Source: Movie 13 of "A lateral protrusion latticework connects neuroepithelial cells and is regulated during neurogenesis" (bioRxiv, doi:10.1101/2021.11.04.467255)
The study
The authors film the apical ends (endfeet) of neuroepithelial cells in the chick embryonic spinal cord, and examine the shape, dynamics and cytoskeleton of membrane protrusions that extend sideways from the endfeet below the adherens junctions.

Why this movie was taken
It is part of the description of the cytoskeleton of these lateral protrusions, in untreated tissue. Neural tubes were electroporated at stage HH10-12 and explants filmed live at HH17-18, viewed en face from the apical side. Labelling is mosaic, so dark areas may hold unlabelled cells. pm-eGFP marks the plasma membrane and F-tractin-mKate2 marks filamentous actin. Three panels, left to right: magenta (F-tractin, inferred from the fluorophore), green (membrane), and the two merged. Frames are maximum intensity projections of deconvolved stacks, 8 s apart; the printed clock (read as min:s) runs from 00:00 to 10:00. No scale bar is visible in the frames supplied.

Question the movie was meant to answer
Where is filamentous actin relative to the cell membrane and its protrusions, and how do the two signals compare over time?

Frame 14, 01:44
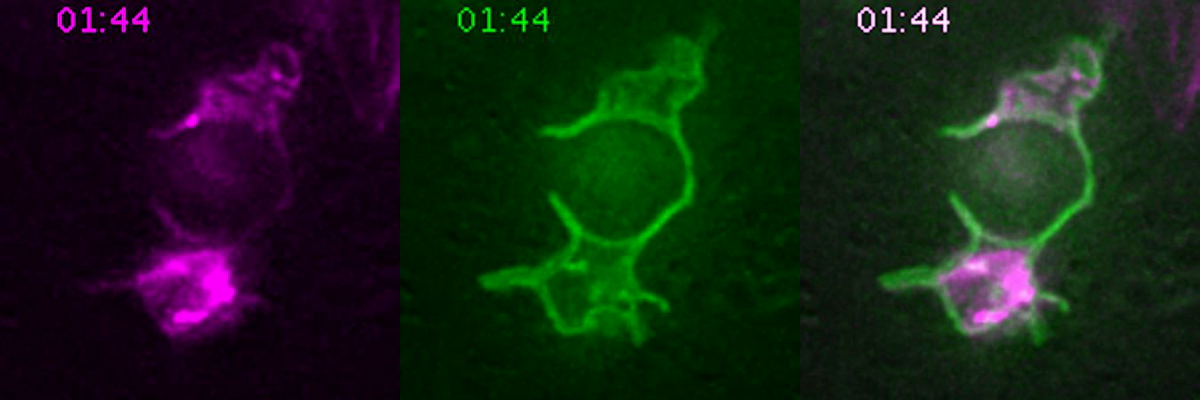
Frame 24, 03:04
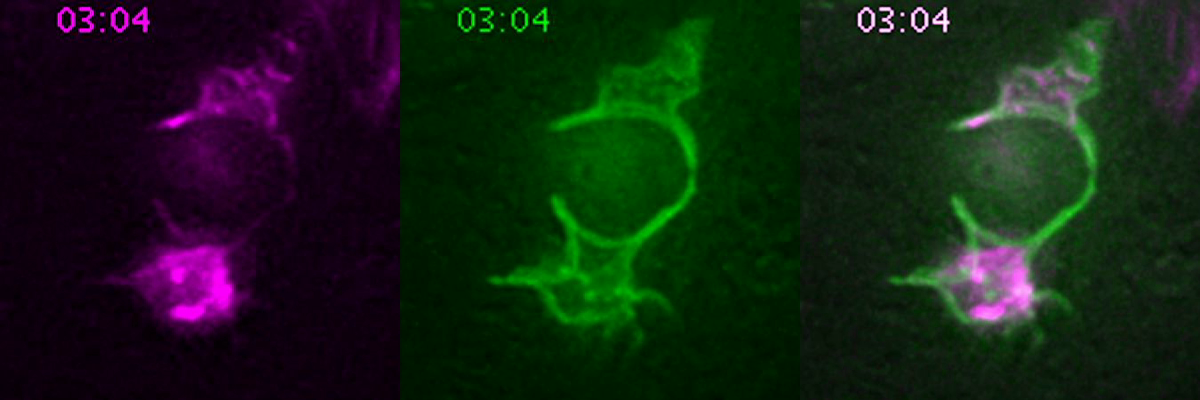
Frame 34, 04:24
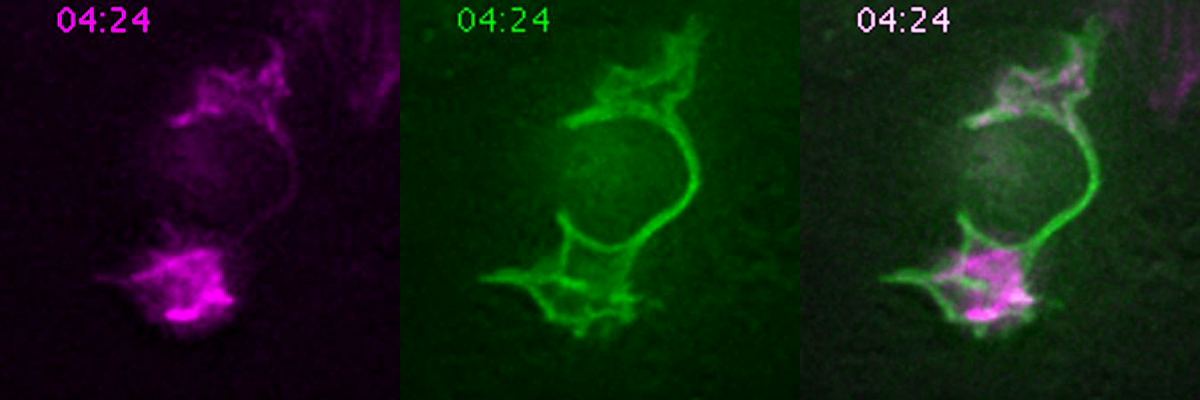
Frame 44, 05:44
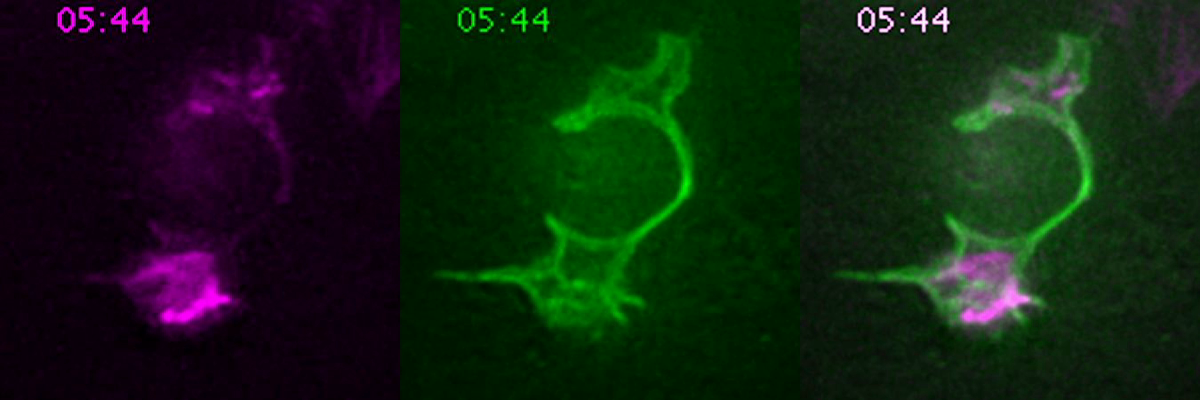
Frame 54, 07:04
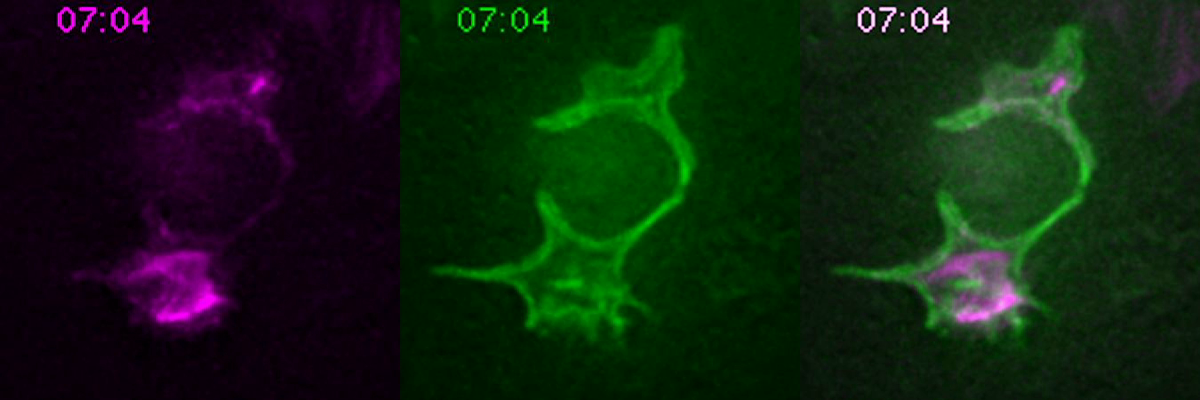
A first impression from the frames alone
Two non-adjacent endfeet repeatedly touch, part and touch again at the same site. Seen: the upper process crosses to the lower one in about half a minute (01:12-01:44). The membrane arc opens around 02:16-02:40, 03:12-04:00 and 07:44-08:40, and closes each time near the same bend. Late gaps show a blunt upper tip and a tapered lower tip, and the membrane is brightest at the bend when closed. Inference: separate tips touch or overlap reversibly, which favours probing or adhesive contact over stable fusion. A fixed meeting site suggests guidance by a cell border or a local adhesive patch. Repeated short contacts could carry contact-dependent signals beyond immediate neighbours, but nothing here tests signalling.

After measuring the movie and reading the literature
Two cells' side arms touch, part, touch again
In one pair of cells in the chick spinal cord, thin side arms that meet around the cell between them come apart three times in ten minutes and join up again, as stills of this same pair in the source paper already show.

Two labelled apical endfeet flank one unlabelled or weakly labelled cell, and each sends a lateral protrusion around its outline. The first reader reported that the tips touch, part and touch again at one place.

What cannot be tested comes first. Both cells are green and the frames are projections, so this movie cannot tell touch from a near miss or from overlap. Adhesion, guidance and signalling are untested.

The parting and rejoining of the bridge is real in this one pair. On the traced arc, the dip in membrane signal marks three openings after the first crossing: frames 18-21, 25-31 and 59-65. The unbroken lower arm, measured in the same way, never dips that far. Two of the three re-closings, at frames 32 and 66, are unambiguous. The other keeps a seam and disappears at a stricter threshold. Drift, bleaching, saturation and repeated frames do not explain the openings.

Two details need narrowing. The meeting place is not fixed: the gap moves over about 24 pixels, near 1 um on an inferred scale, while landmarks hardly move. The junction is brighter than the lower arm in the two long bridges (about 1.5-1.6 times) but not clearly in the two short ones. End-to-end meeting or near miss for short bridges, and side-by-side overlap for long ones, is an inference.

Repeats are thin. In Movie 8 one arc passes a connectivity test, fails it, then passes again, by a modest margin, and the same test also fires later where no closed arc is clear by eye. In Movie 12 a re-contact I first saw by eye did not survive measurement. Movies 9 and 11 gave none that I could score. So the count is one clear pair here and one modest case in four other movies.

The best explanation is two separate protrusions that reversibly approach and meet, about 90% likely for separate and reversible. The shape of the cell between them may be enough to return the tips to the same region.

The source paper largely has this. Figure 5A is this movie, with stills of the same bridge open, closed, open and closed, although its legend is about actin. The text and Figures 4 and 9 describe tips that meet, extend along each other and retract, without fusion. Only the explicit timing of repeated re-engagement is missing from what I read. Repetitive protrusion with transient contacts is also known for dendritic filopodia in culture.

A possible extra, that parted tips step together, rests on 17 steps in one pair and could arise simply because tips cannot pass each other.

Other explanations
(1) Tips pass at different depths and only look joined: about 40% for bridges 1-2, about 15% for 3-4. For: seam in 1-2, same-colour projection. Against: Figs 4D,E and the authors' z-stack contact measurements in other pairs.
(2) One continuous process that thins or leaves focus: about 3%. Against: outgrowth seen in frames 11-14 and separate tip movements.
(3) A fixed adhesive patch: about 10%. Against: the gap moves about 24 px. For: re-closings fall within about 1 um. No comparison with random encounters was made, and one pair cannot support it.
(4) Lasting fusion: about 2%; bridges 1-3 all reopen (bridge 4 lasts to the end of the film). Brief fusion is not excluded by a membrane label.
(5) Drift, bleaching or display artefact: under 2%.

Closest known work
Nearest: PMC8995095 (opened), the published version: same movies, tip-to-tip meeting, extension along each other, retraction, no fusion; it asks for study of local contact dynamics. What is left as new is only the explicit timing and count in one pair. PMC3788765 (opened in passages): cultured dendritic filopodia protrude repetitively and contact each other transiently, with ZO-1 and nectin/cadherin components at contacts; different cells, contacts often 1 h or more. PMC11789279 (opened in passages): mouse spinal cord protrusions reach past neighbours, median lifetime 4 min, contain DLL1, filmed every 2 min; no repeated tip contact in the passages read. PMC3104346 (abstract only): transient filopodial contacts between non-neighbours in fly notum. PMC6584357 (abstract only): basal Delta-bearing protrusions in zebrafish.

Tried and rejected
Fixed site: not supported, the gap wanders about 24 px. "Brightest when closed" as a rule: true of 2 of 4 bridges. Movie 12 re-contact scored by eye: withdrawn after the tip-gap measure, which is itself threshold-dependent because the magenta tip is dim. First gap metric picked the dim upper base in closed frames; replaced by the local-flank metric with control. First Movie 8 ridge measure mixed in the dark cell's texture; replaced by the connectivity test with an interior control, whose left box failed and whose late runs look false. F-tractin on the bridge was displayed but is too dim to relate to opening. Not run: random-encounter null.

